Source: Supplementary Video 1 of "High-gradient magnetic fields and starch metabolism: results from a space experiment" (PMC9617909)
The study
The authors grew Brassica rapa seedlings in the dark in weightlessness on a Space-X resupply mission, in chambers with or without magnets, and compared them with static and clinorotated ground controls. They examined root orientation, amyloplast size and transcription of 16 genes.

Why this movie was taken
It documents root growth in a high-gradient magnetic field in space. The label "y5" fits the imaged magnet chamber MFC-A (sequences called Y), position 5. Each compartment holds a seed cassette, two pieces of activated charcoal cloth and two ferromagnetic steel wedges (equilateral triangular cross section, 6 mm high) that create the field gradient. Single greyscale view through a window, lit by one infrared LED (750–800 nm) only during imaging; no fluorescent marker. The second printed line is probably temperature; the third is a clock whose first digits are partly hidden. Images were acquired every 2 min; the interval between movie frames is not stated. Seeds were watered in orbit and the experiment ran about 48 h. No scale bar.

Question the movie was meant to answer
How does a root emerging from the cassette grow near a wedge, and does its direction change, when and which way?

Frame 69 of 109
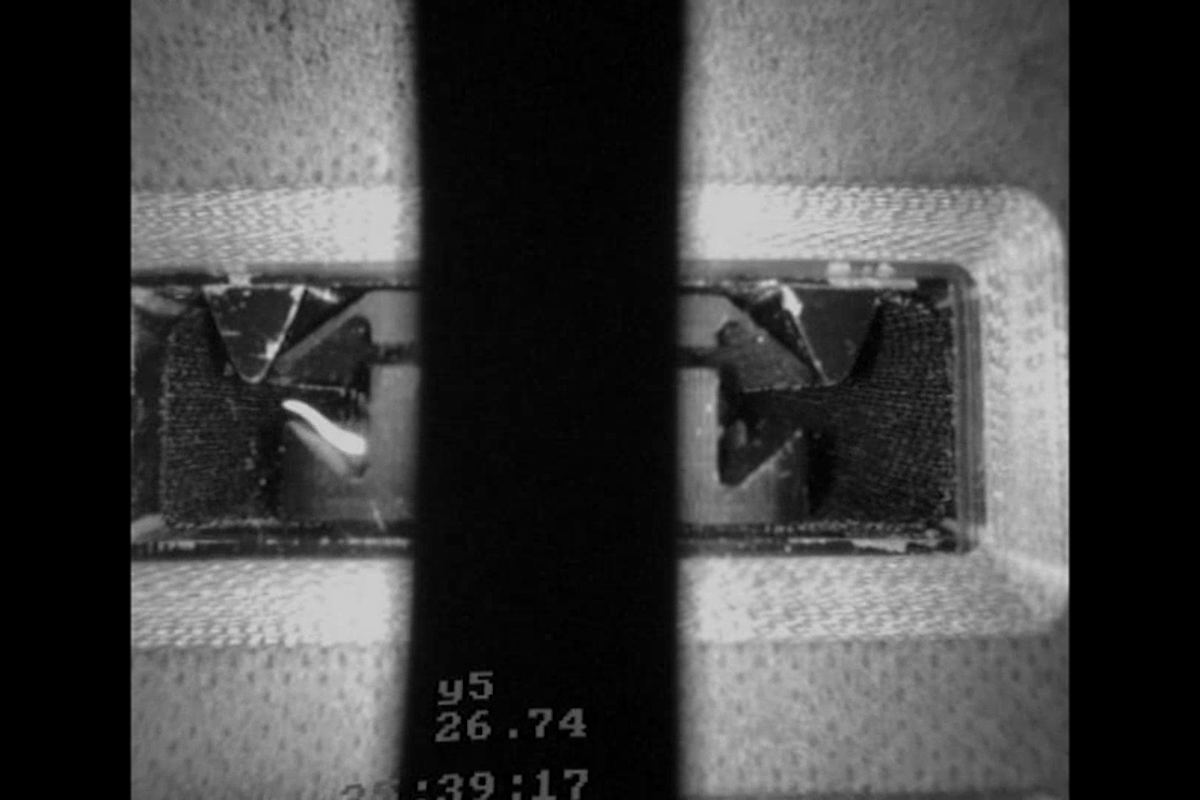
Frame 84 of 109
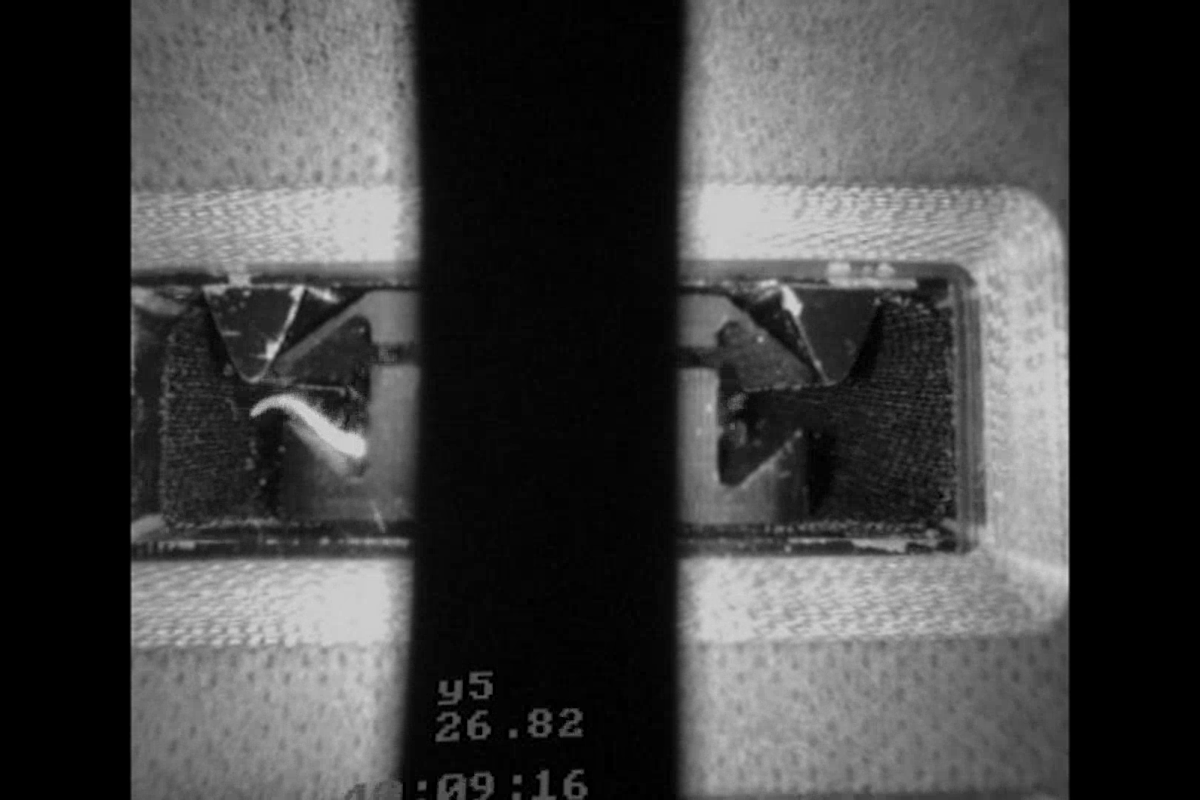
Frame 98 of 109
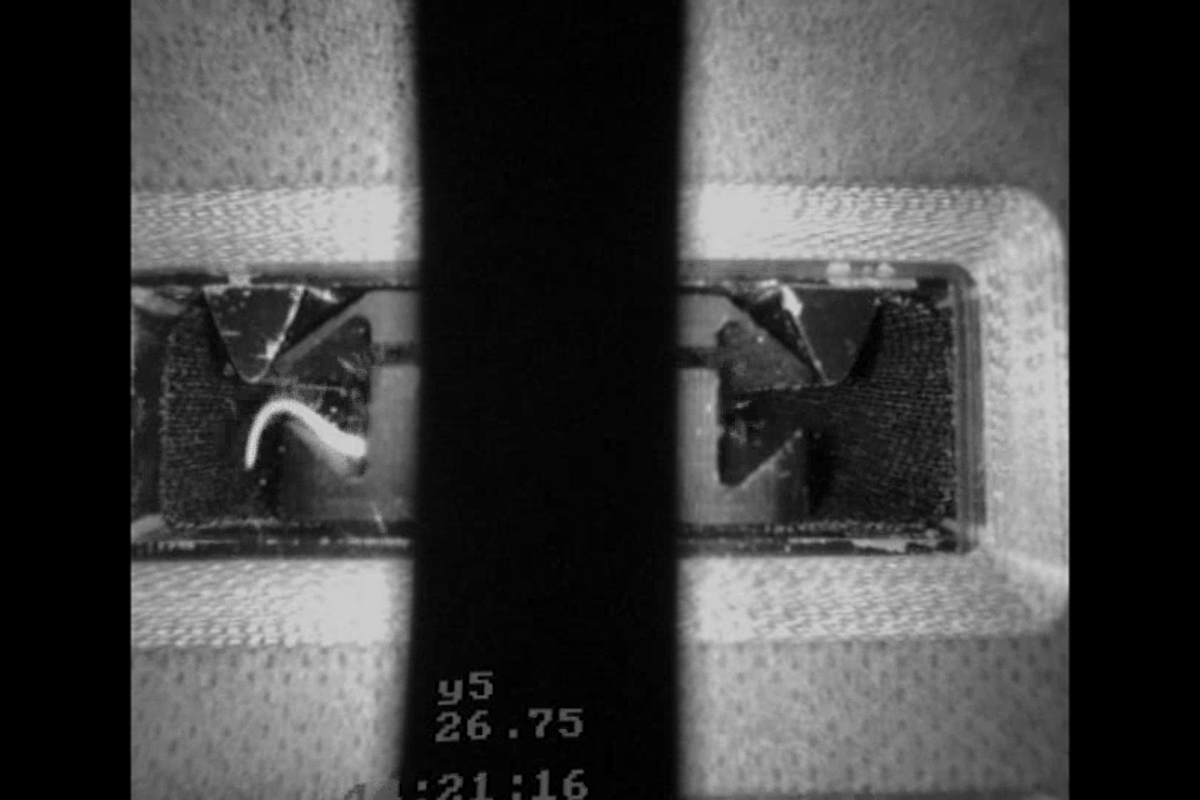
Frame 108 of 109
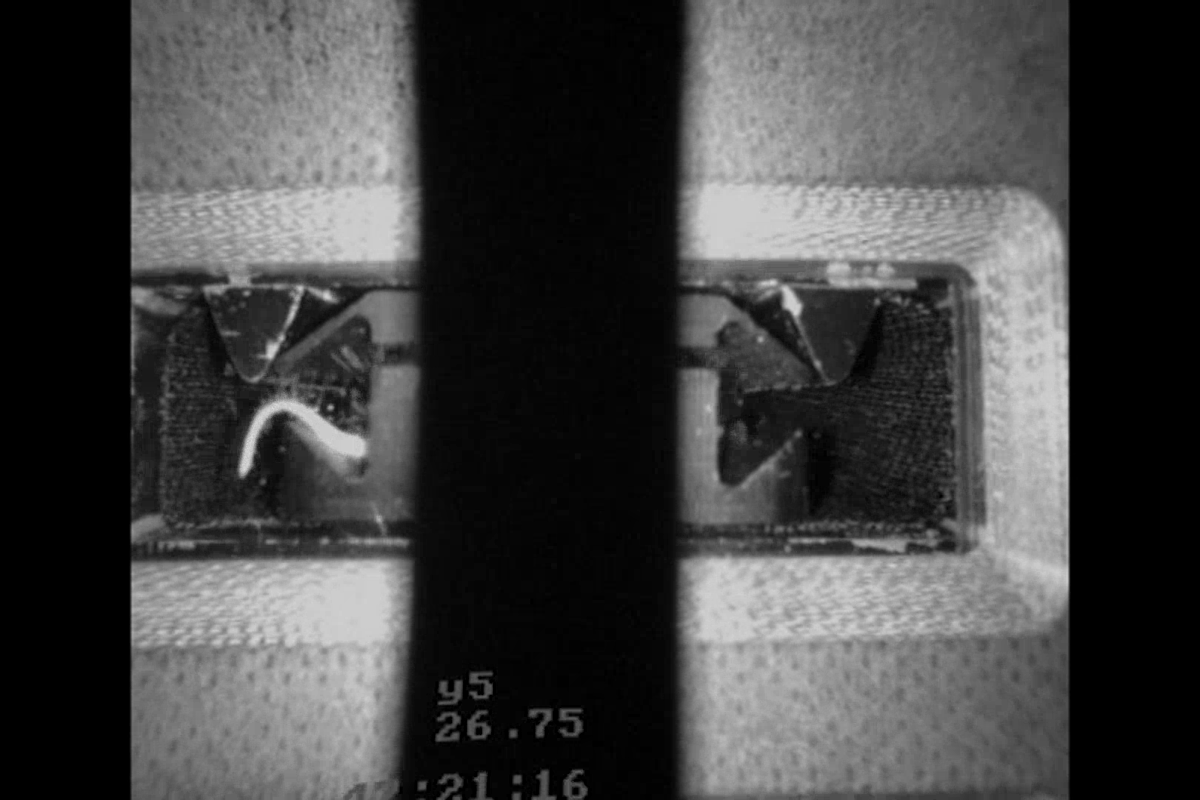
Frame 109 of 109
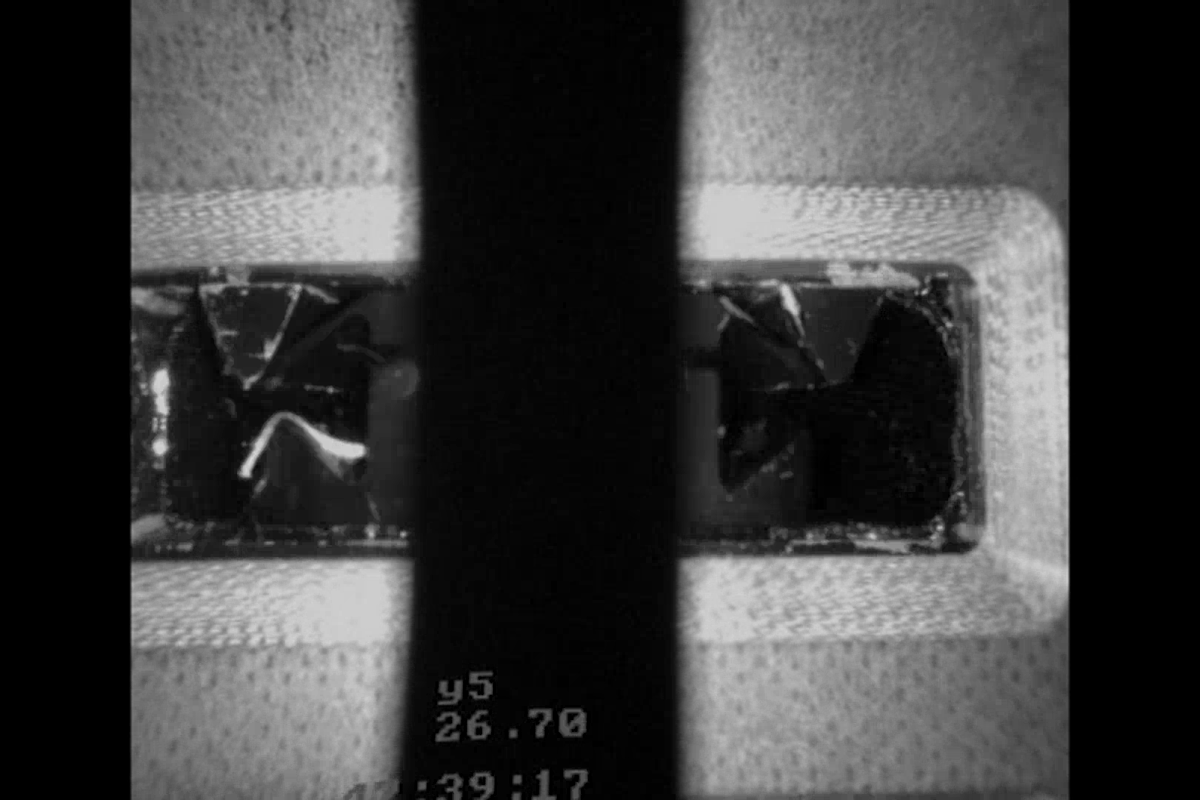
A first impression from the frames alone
Most of the turn takes place after closest approach and overshoots straight growth. Seen: the apex is about 1.2 mm from the wedge point near frame 78, but much of the heading change, from about 35 to roughly 80 degrees, happens after frame 84 while the tip recedes from about 2 to 5 mm. Most of it is over within two hours, and the apex does not swing back beyond a few degrees. Established: tropic bending lags behind stimulation because auxin redistribution and differential growth take time. Inference: a signal acquired near the wedge may persist in the elongation zone, or the tip may keep responding in a weaker field until aligned with the gradient. Simple straightening would stop at or near a straight axis, so the overshoot is the most tropism-like part of the record.

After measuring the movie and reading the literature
Root turns mostly after passing the wedge
In one root filmed in weightlessness, most of a roughly 115-degree turn came while the tip was moving away from a magnetised steel wedge, but this one film cannot show whether a delayed magnetic response, an immediate one, touch or ordinary curling caused it.

The cause of this turn is untested: there is one view, one root, and no movie with a non-magnetic wedge.

What is seen is clear. A Brassica root grown in the dark in orbit approached a magnetised steel wedge, slowed, then curled away. Its apical heading went from +35 degrees (frame 64) to -4 at frame 81, when the tip was nearest the visible wedge point, then to -81 at frame 98. Some 77 of 116 degrees followed closest approach, most within three hours by the printed clock; other tip segments give about 70-89 degrees. The camera did not drift and the basal part held its angles, so this was bending nearer the tip.

Two points change its meaning. The bright line beside the apex is best read as the wedge's long ridge receding in depth; the visible apex is only its near end and the root's depth is unknown. For depths up to 20 mm closest approach comes at frames 71-81 and 77-99 degrees follow it. The order survives; the quoted distances do not. Second, projected elongation fell about fourfold around closest approach and rose about fivefold as the turn developed. A root that is barely elongating can barely bend, so a late turn need not mean a stored signal. With the root in the front plane, an immediate response scaled by elongation fits (R2 0.83) as well as a 1.5-hour delay (0.84). With the root 5 or 10 mm deep, delayed models fit better. Depth could not be recovered.

Contact is a live rival: the root's edge lay 3-5 pixels from the projected ridge for about two hours, and roots are known to bend actively away from obstacles.

The clinorotated movie supports only part of the claim. Overshoot away from the wedge is seen in 2 of 2 roots, a lasting overshoot in 1 of 2. There the hook of 108 degrees reversed by about 70, and it was over before the tip was nearest the visible apex, so the order of events holds in 1 of 2 by that measure. It showed no stall before turning. Curving is also common without magnets: 65 of 70 germinated seedlings, though inside the cassettes.

The paper reports only that this root curves away. What is left as new is a time course in one root.

Verdict: timing and overshoot are real in this root, and simple straightening is excluded. A magnetic cause is about 40% likely; a delayed signal is not shown. Decisive tests: a second viewing angle, an identical non-magnetic wedge, and starchless roots.

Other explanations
1. Contact or near-contact with the ridge, then touch-driven bending or release (about 30%, inferred). For: stall and edge 3-5 px from the projected ridge for about 2 h in movie 1; in movie 2 the tip comes within 4 px of it just before turning. Against: projected nearness is not contact; in movie 2 the tip was still advancing up to fr 48, with no stall before the turn; much of movie 1's bend is added over later hours.
2. Spontaneous, moisture-guided or nutational curving (about 25%). For: 65 of 70 germinated seedlings in the chamber without magnets scored curved, though inside the cassette; hooks in Fig. 2; reversal in movie 2. Against: both filmed roots turn away from the wedge, but n = 2 and selected.
3. Straightening alone: rejected for movie 1, since -81 is far past the emergence axis of about +12. It may explain movie 2's reversal.
4. Motion in depth seen in projection: may contribute to the stall and rapid reappearance; not excluded.
5. Stored signal expressed late: allowed, not shown.
6. Drift or imaging artefact: rejected.

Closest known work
Nearest: PMC9617909 (opened) - same root, reported only as curving away. Left as new: the timing, the elongation stall, the overshoot, and the contrast with movie 2's reversal, each in one root.
PMC6436155 (opened, passages): wheat coleoptiles under transient tilting show a 13-min reaction time and a memory process independent of statolith motion. Same: response may outlast stimulus; differs: shoots, gravity, controlled stimulus.
PMC7010715 (opened, passages): maize roots on a clinostat straighten after about 45 deg once the stimulus is withdrawn. Resembles movie 2's reversal, not movie 1's lasting bend.
PMC6972528 (opened, passages): obstacle-avoidance bending is active and auxin-dependent. Relevant rival; Arabidopsis, known barrier.
PMC12100457 (opened, passages): gradient field reduced Arabidopsis root curvature and PIN3 asymmetry on a clinostat; different geometry. It cites Kuznetsov and Hasenstein 1996, not opened.
PMC9861679 (abstract only): slow clinorotation itself triggers root curvature, relevant to movie 2.

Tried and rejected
Drift: none. Tracking before fr 64 and at fr 109 followed reflections or changed optics; discarded. First movie 2 tracking merged with a static dot at fr 60-66; repeated with it masked. Force fits over five depths and nine lags: best lag runs from 0 to the 3-h limit, so no lag is claimed; at 15-20 mm no model fits well (best R2 0.66 and 0.42). Depth from the optical shift when fixative filled the chamber: inconclusive, because the root moved and its base is hidden by the cassette lip. My earlier statement that movie 2's root paused before turning was wrong and is withdrawn. Fixed whole-root swing rejected.

